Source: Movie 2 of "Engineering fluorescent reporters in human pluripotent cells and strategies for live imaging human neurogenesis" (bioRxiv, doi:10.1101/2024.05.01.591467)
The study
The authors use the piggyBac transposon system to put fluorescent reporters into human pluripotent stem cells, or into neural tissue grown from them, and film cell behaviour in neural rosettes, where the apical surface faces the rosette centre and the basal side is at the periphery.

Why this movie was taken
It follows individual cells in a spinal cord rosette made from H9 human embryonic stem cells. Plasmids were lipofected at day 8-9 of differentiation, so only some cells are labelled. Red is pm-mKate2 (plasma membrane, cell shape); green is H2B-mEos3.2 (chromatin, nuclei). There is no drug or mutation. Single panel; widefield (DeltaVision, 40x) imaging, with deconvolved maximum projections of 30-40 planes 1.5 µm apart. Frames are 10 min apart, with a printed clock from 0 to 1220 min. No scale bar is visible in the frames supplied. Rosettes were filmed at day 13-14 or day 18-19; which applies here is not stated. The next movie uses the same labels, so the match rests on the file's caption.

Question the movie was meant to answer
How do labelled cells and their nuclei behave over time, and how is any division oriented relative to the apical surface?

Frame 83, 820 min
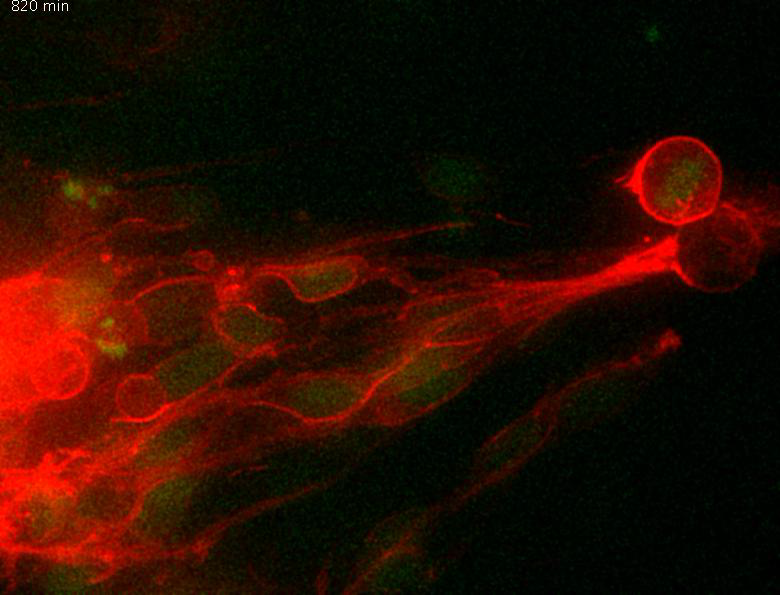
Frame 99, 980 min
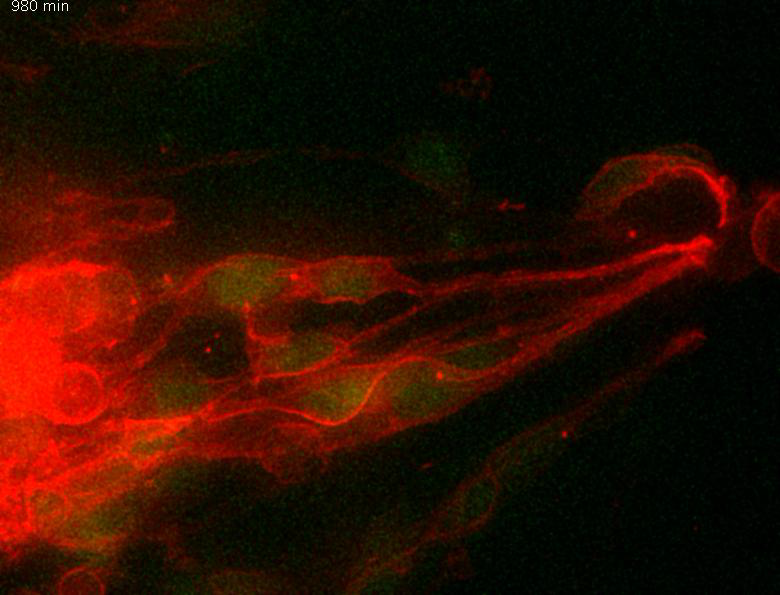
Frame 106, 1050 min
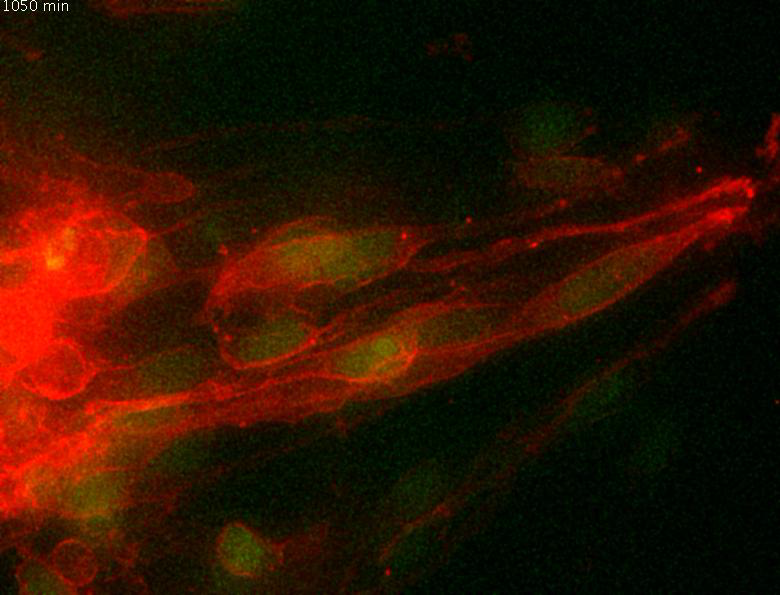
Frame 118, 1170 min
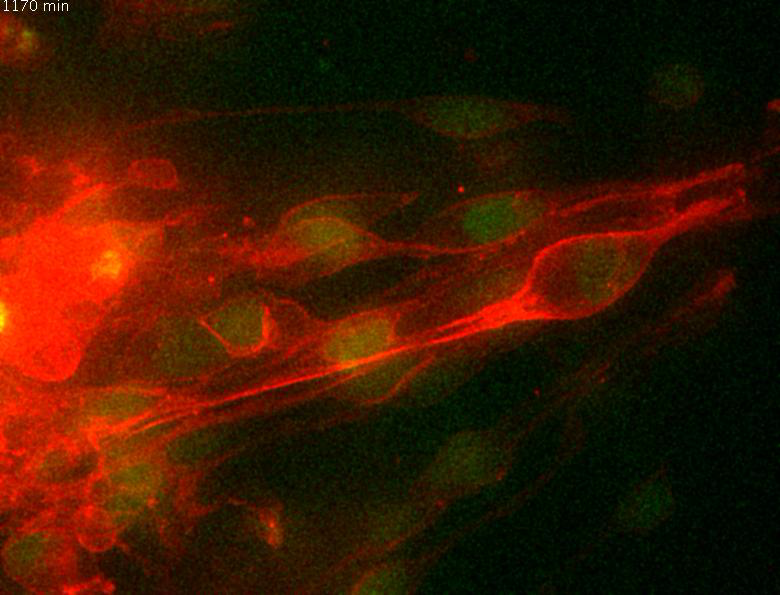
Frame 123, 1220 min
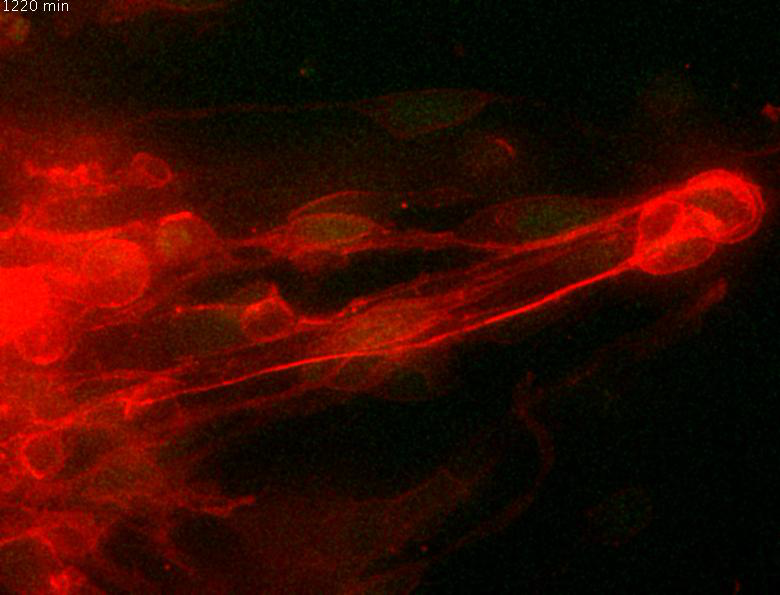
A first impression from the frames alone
Daughter of a tilted division retreats from the apical face while membrane fragments remain apical to it: candidate apical abscission. Seen: after arching at the apical face at 980 min, the daughter becomes compact and moves basally. At 1040-1050 min a beaded strip of pm-mKate2 lies between it and the apical surface, with a gap by 1050 min; the strip is faint by 1080 min. The cell contracts to a sliver by 1120 min and fades by about 1150 min. Established: newborn spinal cord neurons in chick can shed their apical tip by abscission. Inference: this could be withdrawal with a shed apical remnant, following a strongly tilted division. Death, loss of focus, or the strip belonging to the sister or another cell are real alternatives; a faint nucleus sits near that place from about 1110 min.

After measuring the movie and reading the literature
Supposed shed cell tip may be sister cell
After one human spinal cord progenitor divides, a daughter cell pulls back from the rosette's inner surface, but the membrane "fragment" it seems to leave behind lies over a faint nucleus and is more likely the edge of another, out-of-focus cell, probably its sister.

What cannot be settled comes first. Whether the strip is continuous with a cell needs the z-stack, and sister identity could not be proved: between 1010 and 1020 min no second nucleus is resolved. Everything below concerns one division in one movie.

A progenitor at the upper edge of the labelled fan divides at about 830-840 min. Its chromatin masses lie about 30 degrees from image horizontal, roughly along the fan, so one daughter begins more apical than the other (two-dimensional only). Both stay arched at the apical face, and two H2B lobes remain separate to 990 min.

The withdrawal is real. From 1000 min the basal daughter compacts and leaves the apical face. Its nucleus moves from x=644 to x=504 while the apical tip of the fan hardly moves, and a bright knob on its apical side closes from about 80 to 34 pixels from the nucleus. Later body movement is mostly shared with a neighbour, but the shortening is its own.

The claim that membrane was left behind is not supported. With the knob masked out, the strip has H2B signal above all random placements in 5 of 5 frames, and this is not bleed-through, since the much brighter fan tip has no green excess. The nucleus is broad and centred slightly above the strip, as expected if the strip is the lower membrane edge of a blurred cell. The evidence is not all one way: simple red/green correlation was nil at 1040 and 1050 min, and overlap in a projection could be chance. The owner is probably the sister, whose lobe lay there until 990 min; a different cell is the main rival.

The "sliver" at 1120 min is the neighbour's border, and the daughter persists as a haze, probably out of focus. Death is unlikely but not excluded: the nucleus stays single, though it becomes smaller and brighter where it overlaps its neighbour. Fate is untested.

The paper's abscission case, Movie 3, differs: long thin process, basal nucleus, compact particle. The nearest published work opened describes the same process in chick spinal cord. Methods confirm that these are maximum projections of thick tissue. Figures 2, 3, 4, S1 and S3 do not show this event.

A different bright piece at the right image edge from about 1010 min might be membrane left by the pair, or part of the opposite cell. The crop and projection prevent a decision.

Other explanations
For the strip: (1) another cell entering focus at frame 104, about 0.15: fits the unresolved lobe at 102-103, but then the sister must have disappeared. (2) The daughter's own process, still attached, about 0.1: the knob is its own and touches the strip in projection. (3) Shed apical remnant lying over an unrelated nucleus, about 0.06: cannot be excluded without z; against, the nucleus is in place in 5 of 5 frames, and in the 1 of 1 abscission seen in Movie 3 the remnant is a compact particle off a thin process.
For the daughter: death, about 0.1. H2B stays one unfragmented nucleus at frames 106-112; it brightens and shrinks at 109-111 (mean 24-27, area 1396 to 917 px), which would suit condensation but is confounded by overlap with the neighbour.
A different red piece at the right edge (about x 750, y 150 from frames 102-103) could be apical membrane left by the pair, about 0.1; it meets the image edge beside a rounding opposite cell, and similar spurs are there at the start of the movie.

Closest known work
Nearest opened: PMC5653239 (passages), chick spinal cord: cells with a basal nucleus and long process constrict, shed an apical particle and withdraw. Same: apical detachment and withdrawal in spinal neuroepithelium. Differs: here human rosette, soma still apical soon after division, no particle demonstrated. PMC7252506 (passages opened): withdrawal after abscission with cilium membrane kept at the tip; the knob here is similar in place but has no cilium marker. PMC2398773 (passages opened): mouse cortex; asymmetric divisions where one daughter lacks apical membrane, and retraction before basal progenitor mitosis. PMC7892903, PMC5945229: abstracts only. Left as new: nothing established; one more example of basal withdrawal after a division.

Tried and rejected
Backward tracking from the later nucleus merged with the daughter at frame 103; the two-lobe fit did not resolve a sister at 102-103. Both fail to prove lineage. The first null window overlaps the nucleus from about frame 112, so its z values are used only for 104-111. Trackers of the right-edge piece and of the daughter jumped to other objects at frames 104 and 107 and were discarded. Whole-box red/green correlation was weak. Bleed-through and global focus shift rejected. Four literature searches found no account of this exact event.

